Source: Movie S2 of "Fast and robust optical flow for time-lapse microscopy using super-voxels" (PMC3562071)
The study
The authors develop a software method for optical flow, meaning an estimate of the direction and distance that image structures move between consecutive 3D volumes. They apply it to light-sheet recordings of fluorescently labelled nuclei in Drosophila and zebrafish embryos.

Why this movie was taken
It applies the method to a previously published zebrafish recording (Keller et al., 2008) covering epiboly and formation of the body axis. No treatment is mentioned. Left panel: maximum intensity projection of the raw microscopy data, in grey; bright spots are taken to be labelled nuclei (the exact reporter is not stated here). Right panel: estimated flow for each voxel contributing to that projection; colour codes motion according to the square key at top right (green upper left, blue upper right, orange-red lower left, magenta lower right); black is background. Flow was computed in 3D; how the depth component is shown is unsure. Clock, apparently h:min:s, runs from 00:00:00 to 03:29:00, about 1 min per frame. The text says 220 time points; this file has 210 frames. Scale bar 50 µm.

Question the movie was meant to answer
How do nuclei in different parts of the embryo move over time, and how does the estimated flow compare with the raw images?

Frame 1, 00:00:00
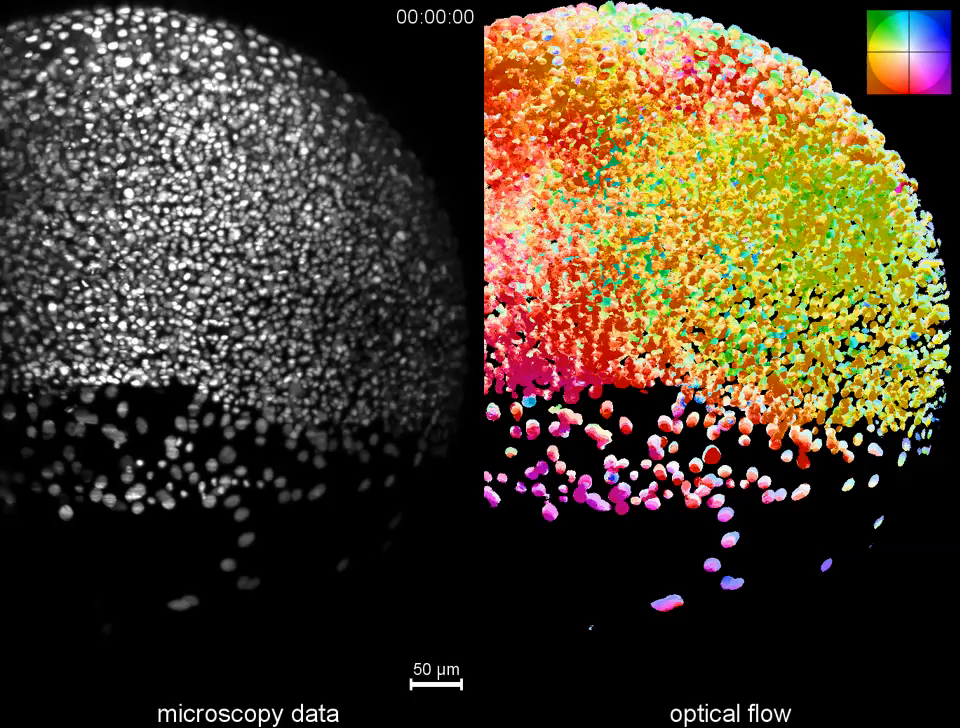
This is a zebrafish gastrula, in which a blastoderm of thousands of cells spreads over a single large yolk cell. In zebrafish generally, the yolk syncytial layer, whose nuclei share the yolk's cytoplasm, helps pull the blastoderm toward the vegetal pole through actomyosin and microtubules. Deep cells meanwhile intercalate, internalise at the margin and converge dorsally to build the body axis. The experiment asks whether flow estimated from labelled nuclei captures these regional movements.

The embryo is already in epiboly: densely packed nuclei cover the animal side and reach slightly beyond the equator, suggesting early gastrulation, while the vegetal yolk is nearly bare. Beyond the dense margin lie sparser, often larger nuclei, probably mostly yolk syncytial nuclei, perhaps with some enveloping-layer cells; nuclear label alone cannot separate them. The margin's straight, stepped edge may be a processing boundary.

The flow estimate is already regional. Marginal cells and many nuclei just ahead of them head vegetally, as epiboly predicts, whereas cells on the far flank move sideways across the embryo, some slightly animalward. That could be early convergence toward the dorsal side, but whole-embryo rotation or drift could contribute, and one frame cannot identify dorsal.

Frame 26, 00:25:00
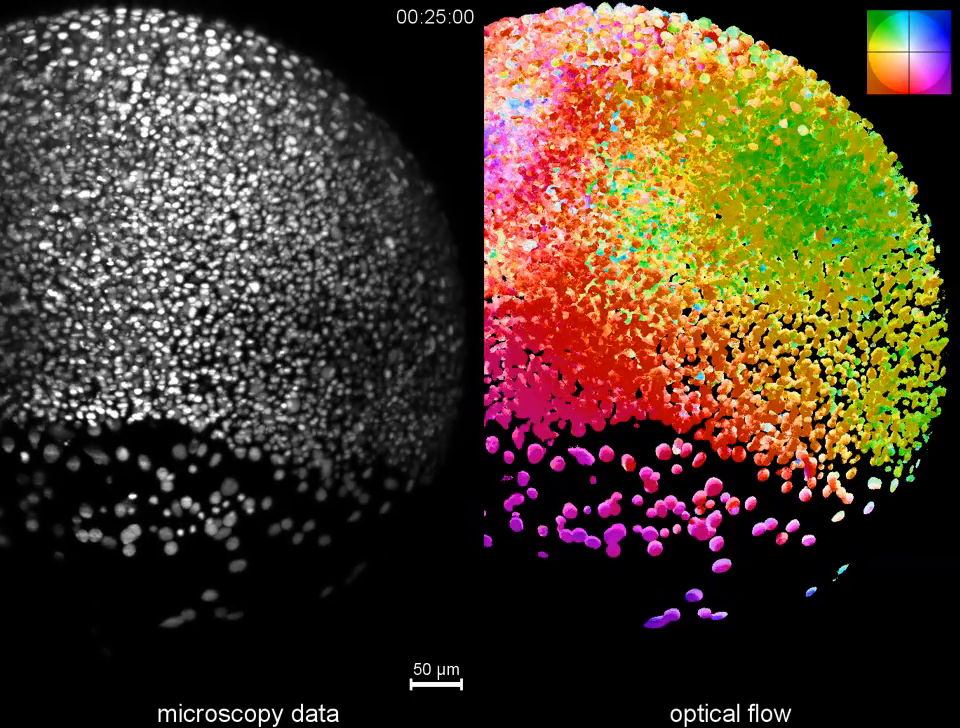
Epiboly is advancing steadily: the blastoderm margin has moved about 33 µm vegetally in 25 minutes, roughly 1.3 µm/min in projection. The sparse nuclei ahead move vegetally at a similar pace (median 1.2 µm/min) and the bare gap persists, so deep cells have not overtaken them. This fits movement coupled to the yolk layer, though tension itself is not visible. The once flat, stepped edge has become rounded and uneven as cells advanced; if it was a processing boundary, that no longer dominates, and it now looks like a real margin.

Convergence has probably begun. Nuclei on the two animal-side flanks approach a common meridian at about 0.1-0.35 µm/min while still sliding vegetally, which rotation alone would not produce. Nearer the equator, far-flank nuclei move mainly vegetally (about 0.8 µm/min) with a smaller inward component; the flow instead assigns them almost purely sideways motion, so its sideways and animalward hues overstate convergence there.

Some yolk-region nuclei also disagree with their assigned flow: those at the far limb plainly slide vegetally, yet are assigned animalward motion. Depth motion or estimation error may explain this, so their hues are weak evidence for direction.

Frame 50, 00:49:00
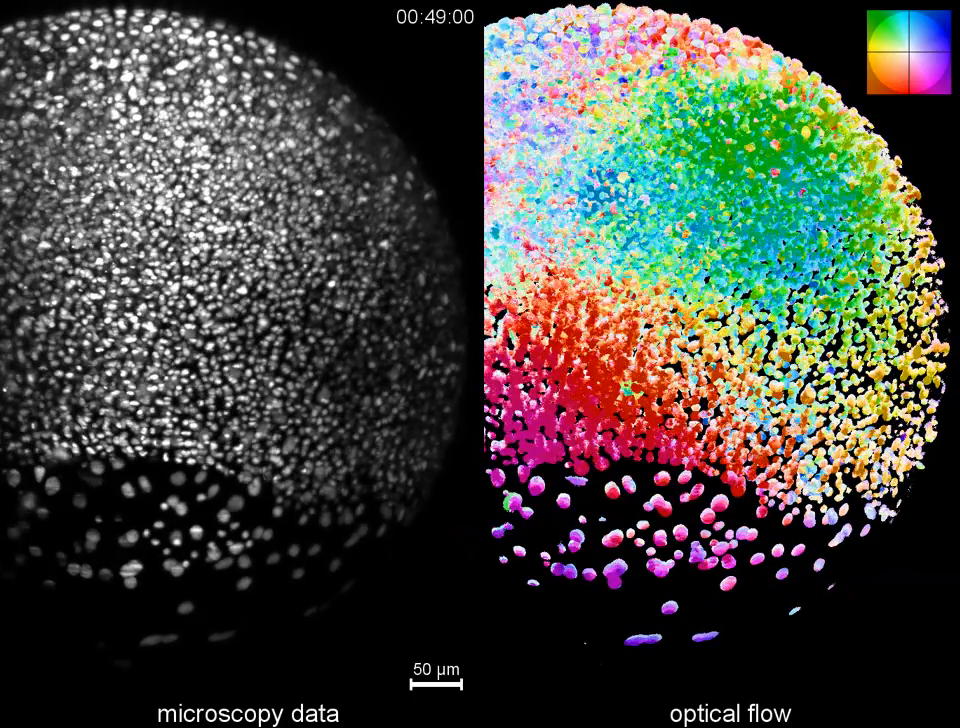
Epiboly continues without stalling: the deep-cell margin advances roughly 35 µm in 24 minutes, about 1.5 µm/min. Individually followed yolk-region nuclei move about 20-30 µm vegetally, so the bare gap narrows in projection. Much of that is foreshortening toward the vegetal limb. Allowing for the embryo's curvature, the margin covers about 37 µm and these nuclei about 33 µm, so deep cells are gaining only slightly, and both may still be moving largely with the yolk layer.

The animal-lateral tissue now turns inward. Far-flank nuclei on the animal side lose their vegetal component and move almost straight toward the meridian at nearly 0.5 µm/min, while near-flank nuclei move inward at about 0.3 µm/min and still slide vegetally. Marginal cells keep heading vegetally. The flow shows the same split, but from about 37 minutes it adds an animalward component on the far flank that the nuclei themselves do not show. Internalised cells migrating animalward beneath the epiblast could contribute to it; the projection cannot separate layers.

The most vegetal nuclei still contradict their hues, drifting vegetally and sideways opposite to the assigned direction.

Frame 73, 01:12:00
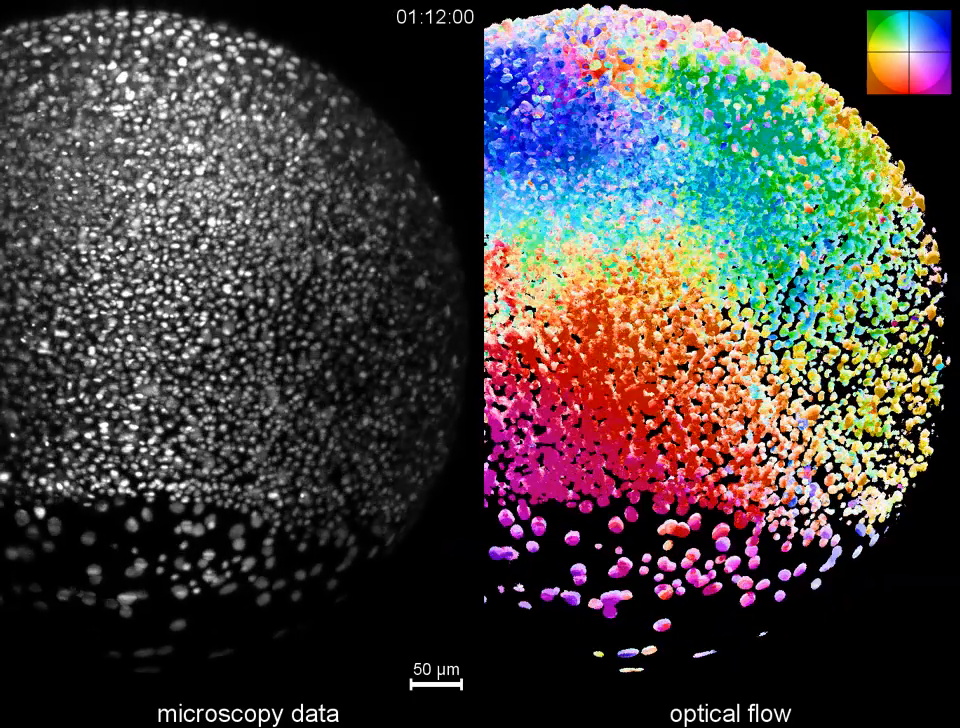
Epiboly quickens slightly, with the deep-cell margin advancing about 39 µm in 23 minutes (about 1.7 µm/min) and clearly outpacing most followed yolk-region nuclei (about 23-31 µm). The lead is no longer only foreshortening: allowing for curvature, deep cells cover about 43 µm and those nuclei about 33 µm. Deep cells may be adding migration and intercalation of their own to yolk-driven pulling.

The blastoderm's motion now looks like convergence and extension. Nuclei on both sides of a meridian move inward, mostly with a vegetal component near the margin and almost purely inward on the animal side. Along the meridian, animal-side nuclei are nearly still while those near the margin move vegetally at about 1.8 µm/min, so the tissue between them must lengthen. In zebrafish, mediolateral intercalation can drive such narrowing and lengthening. Rigid rotation would not bring both flanks together. The meridian is probably dorsal, although no distinct axis is evident in the nuclei, and hypoblast and epiblast remain unresolved. The flow shows these domains too, but gives the animal-side flanks more animalward motion than their nuclei have.

From about 53 to 60 minutes, the flow gives flank and yolk-region nuclei a shared sideways-vegetal bias. Nuclei followed in the raw images keep their previous course, so this is probably an estimation effect rather than drift.

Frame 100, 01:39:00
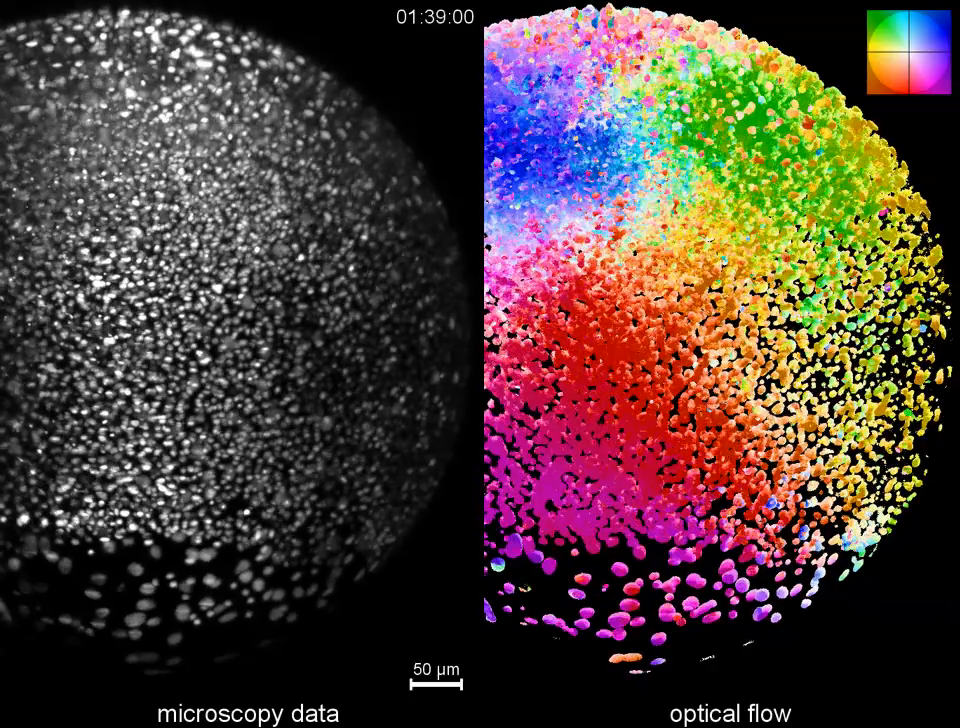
Epiboly continues at nearly the same rate. The deep-cell margin moves about 40 µm vegetally in 27 minutes (roughly 1.5 µm/min), while a followed far-vegetal nucleus moves only about 13 µm, partly because of foreshortening. Deep cells have almost closed the bare gap, and the yolk-region nuclei are crowding into a narrower belt ahead of them.

Convergence and extension persist. The boundary between nearly still and vegetalward-moving cells along the meridian stays roughly where it was while the margin recedes from it, so the vegetalward domain lengthens, as expected if cells intercalate between the converging flanks. In the flow, the far flank's direction swings back and forth within minutes. Nuclei followed there move steadily inward at about 0.3 µm/min, so the swings probably lie in the estimate.

Scattered larger nuclei in the far animal region barely move, while the smaller nuclei around them travel inward at about 0.4 µm/min. The flow likewise gives many of them slow or vegetalward motion amid neighbours assigned animalward motion. They are probably enveloping-layer cells staying in place while deep cells converge beneath them, a hint that tissue layers can be separated by their motion, although nuclear label cannot confirm their identity.

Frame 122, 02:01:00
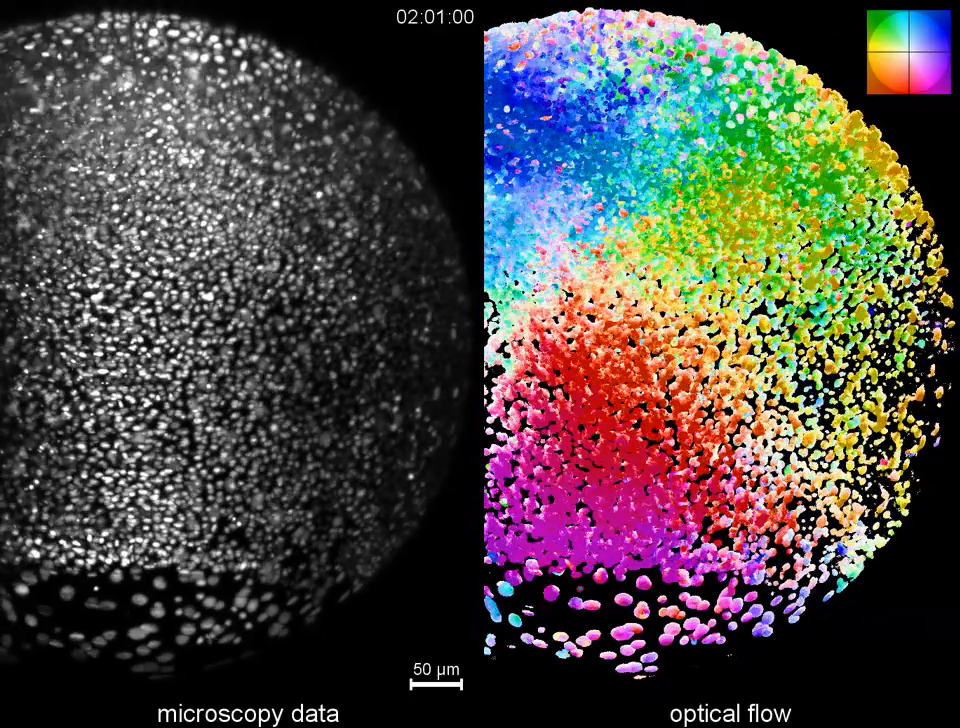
Epiboly is entering its later phase. The deep-cell margin advances another 29 µm or so in 22 minutes (about 1.3 µm/min). It now lies roughly 85% of the way down the visible embryo, and the yolk-region nuclei are compressed into a still narrower belt, with those at the limb barely shifting. The slight slowing is foreshortening rather than weaker force: allowing for curvature, the margin still moves at about 1.7 µm/min.

Convergence persists, with nuclei on both flanks moving toward the presumed dorsal meridian at about 0.3-0.4 µm/min. In the flow, animalward motion spreads vegetally along that meridian from about 1:50, and the divide between opposing motions shifts about 40 µm toward the margin. Nuclei followed along the meridian do not clearly show this advance. They remain nearly still on the animal side and move vegetally at up to 1.5 µm/min near the margin, so the tissue between keeps lengthening, and recruitment of more cells into animalward movement cannot be claimed yet.

Nuclei form a dense band beside this meridian with a fairly straight lateral edge. This could be the emerging axis, but the flow crosses the edge smoothly, and an imaging seam remains possible.

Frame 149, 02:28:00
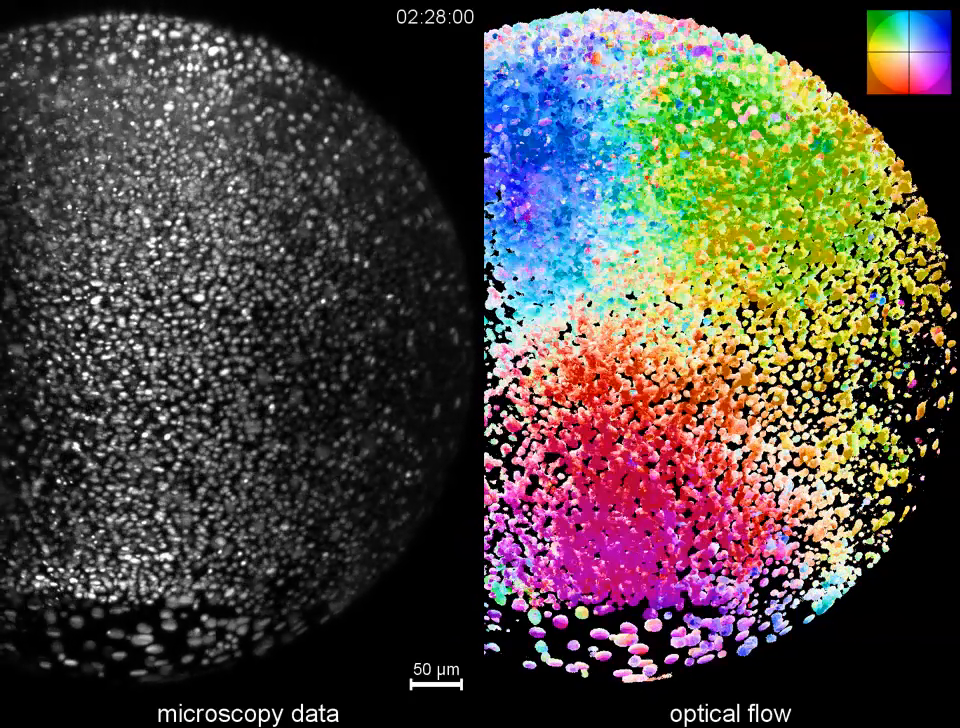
Epiboly keeps its pace. The deep-cell margin advances about 36 µm in 27 minutes (roughly 1.3-1.4 µm/min in projection, and close to 2 µm/min allowing for the curving surface), with at most 1-2 µm of this from whole-embryo drift. The yolk-region nuclei ahead move only about half as fast in projection, so their belt shortens from about 100 to 70 µm. Nothing suggests a loss of pulling force.

Convergence strengthens. On both flanks, and now clearly beside the margin, nuclei move inward toward the presumed dorsal meridian at about 0.3-0.5 µm/min. Along the meridian, cells just below the equator that were moving vegetally slow to a fraction of their former speed, while those at the margin keep moving at about 1.3 µm/min. The nearly still zone is therefore expanding toward the margin, as if cells leave epibolic movement for the extending axis. Nuclei stay packed near the meridian but thin out on the far flank, which fits lateral cells emptying toward dorsal, though fading signal could contribute.

Around 2:19 the flow gives flank and yolk-region nuclei a shared sideways-vegetal motion. Followed nuclei show little matching change, so this is probably an estimation effect. The band's straight lateral edge has softened without becoming a distinct axis, which favours an imaging seam.

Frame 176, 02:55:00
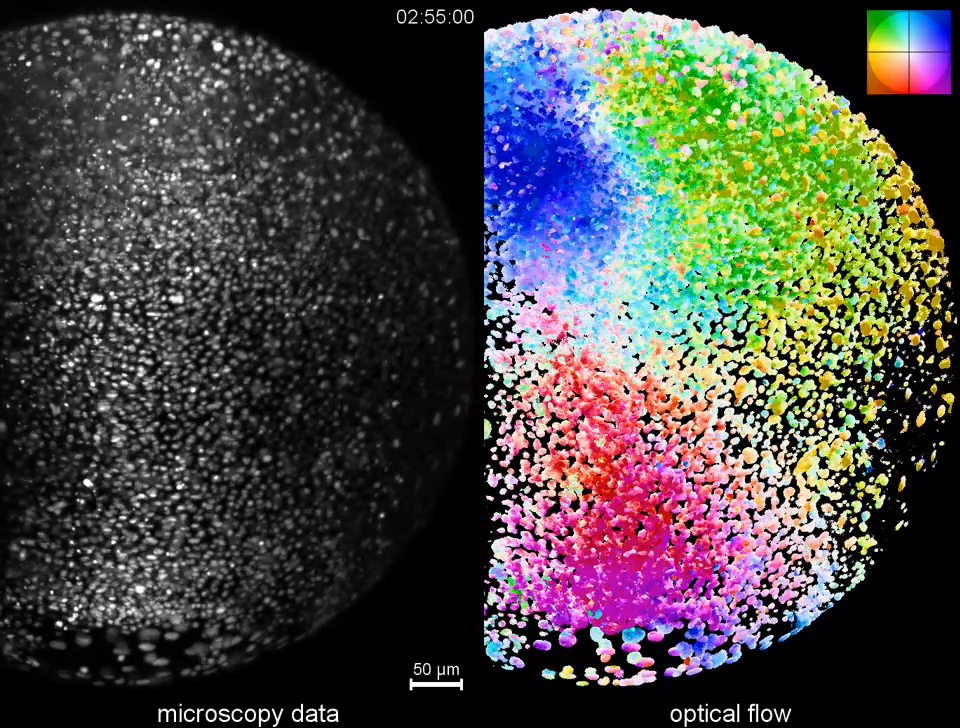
Epiboly now slows in projection: the deep-cell margin advances about 25 µm in 27 minutes (roughly 0.9 µm/min), and the belt of yolk-region nuclei ahead of it shortens to about 50 µm. Deep cells now abut the nearest of these nuclei, probably closing over the yolk syncytial layer toward the vegetal pole. Allowing for curvature, the margin still moves at about 1.6-1.7 µm/min, so most of this slowdown is foreshortening.

Convergence is the strongest so far. Near the margin, nuclei on both sides move inward as well as vegetally (inward about 0.7 µm/min on the near flank and 0.4 µm/min on the far flank), so the packed column between them narrows as lateral cells join it. The flow misses part of this, giving the far side of the margin slow outward motion. On the animal side both flanks move inward, with only slight animalward motion.

Along the meridian, the point where animalward motion gives way to vegetalward motion now lies roughly 100 µm closer to the margin than at about 2:00. In other zebrafish gastrulae, convergence and extension show such a stationary point near the equator, with speed rising away from it [PMC7250581]. Toward the animal pole the deep cells thin out, leaving sparse, larger, almost motionless nuclei, probably of the enveloping layer. No discrete notochord or somites can be made out.

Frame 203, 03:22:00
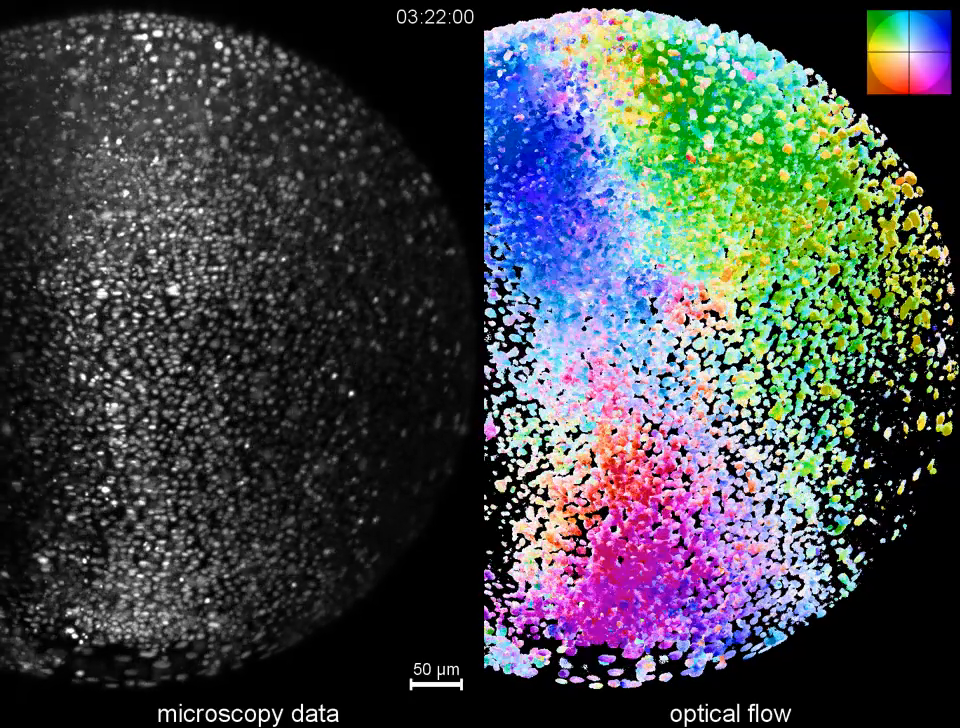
Epiboly is nearing its end in this view, but the yolk is not yet covered. The deep-cell margin advances only about 15 µm in 27 minutes (roughly 0.6 µm/min in projection), and the belt of probable yolk syncytial nuclei shrinks to about 35 µm. Curvature around the vegetal limb accounts for much of this slowing, though a modest real slowdown is possible, since even along the curved surface the margin covers only about 1.3 µm/min.

Convergence persists along the whole visible meridian. On the animal side both flanks move inward at about 0.4-0.5 µm/min, the near flank also slightly animalward. Near the margin, lateral nuclei on both sides travel inward and vegetally toward the packed column. The flow instead gives this tissue slow, changeable motion that at times fans away from the meridian; followed nuclei contradict that, so the fanning is probably an estimation error, or depth motion the projection cannot show.

The turning point between animalward and vegetalward motion creeps another 30-50 µm toward the margin, more than the margin itself advances. The vegetalward domain is therefore shortening, as expected when epiboly wanes while the axis keeps extending. A broad dense band follows the meridian, but no discrete notochord or somites are evident.

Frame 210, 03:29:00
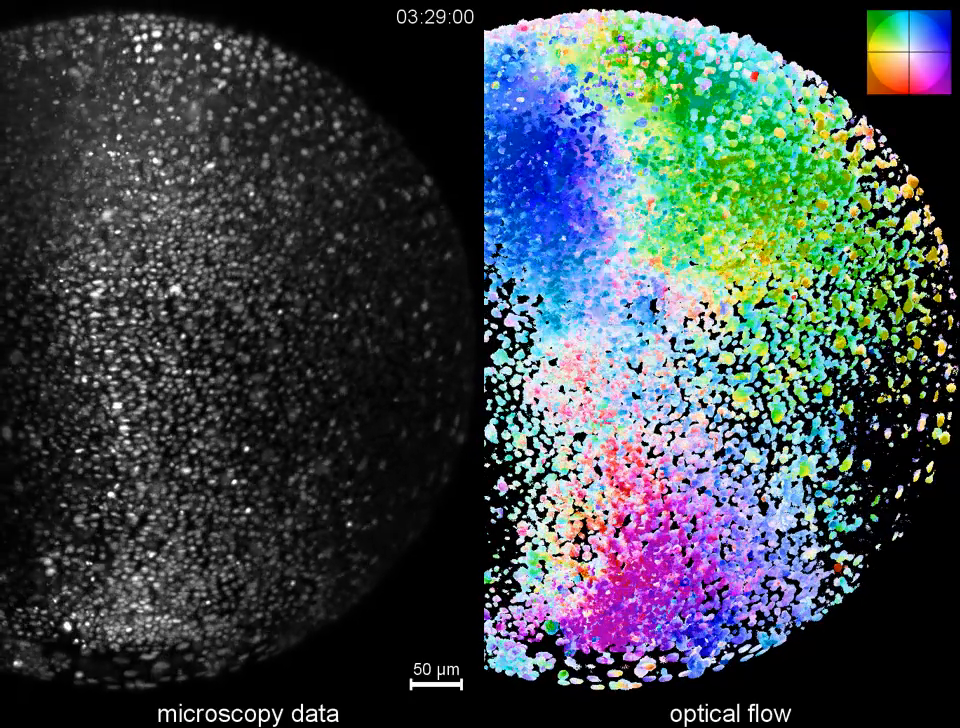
Epiboly ends the recording unfinished. The deep-cell margin advances no more than about 3 µm in seven minutes, close to what can be resolved here. A belt of about 30-35 µm of probable yolk syncytial nuclei remains ahead of it.

Whole-embryo drift is a large part of the minute-to-minute change. From about 3:25, nuclei in every region, including the yolk, share a small vegetal shift of roughly 2 µm, so even the margin's slight advance may be partly drift. The flow's own swing, vegetal and sideways around 3:23-3:24 and reversing by 3:28, does not match that timing and cannot be read as the same movement.

Underneath, convergence continues. Both animal-side flanks keep moving inward, and near the margin nuclei on the two sides still approach the vegetalward-moving column at about 0.5 µm/min each. The flow shows the tissue beside that column moving apart, which these nuclei do not support, so local spreading is unlikely, and flow error or unseen depth motion is the better explanation. The movie ends without a distinct notochord or somites.

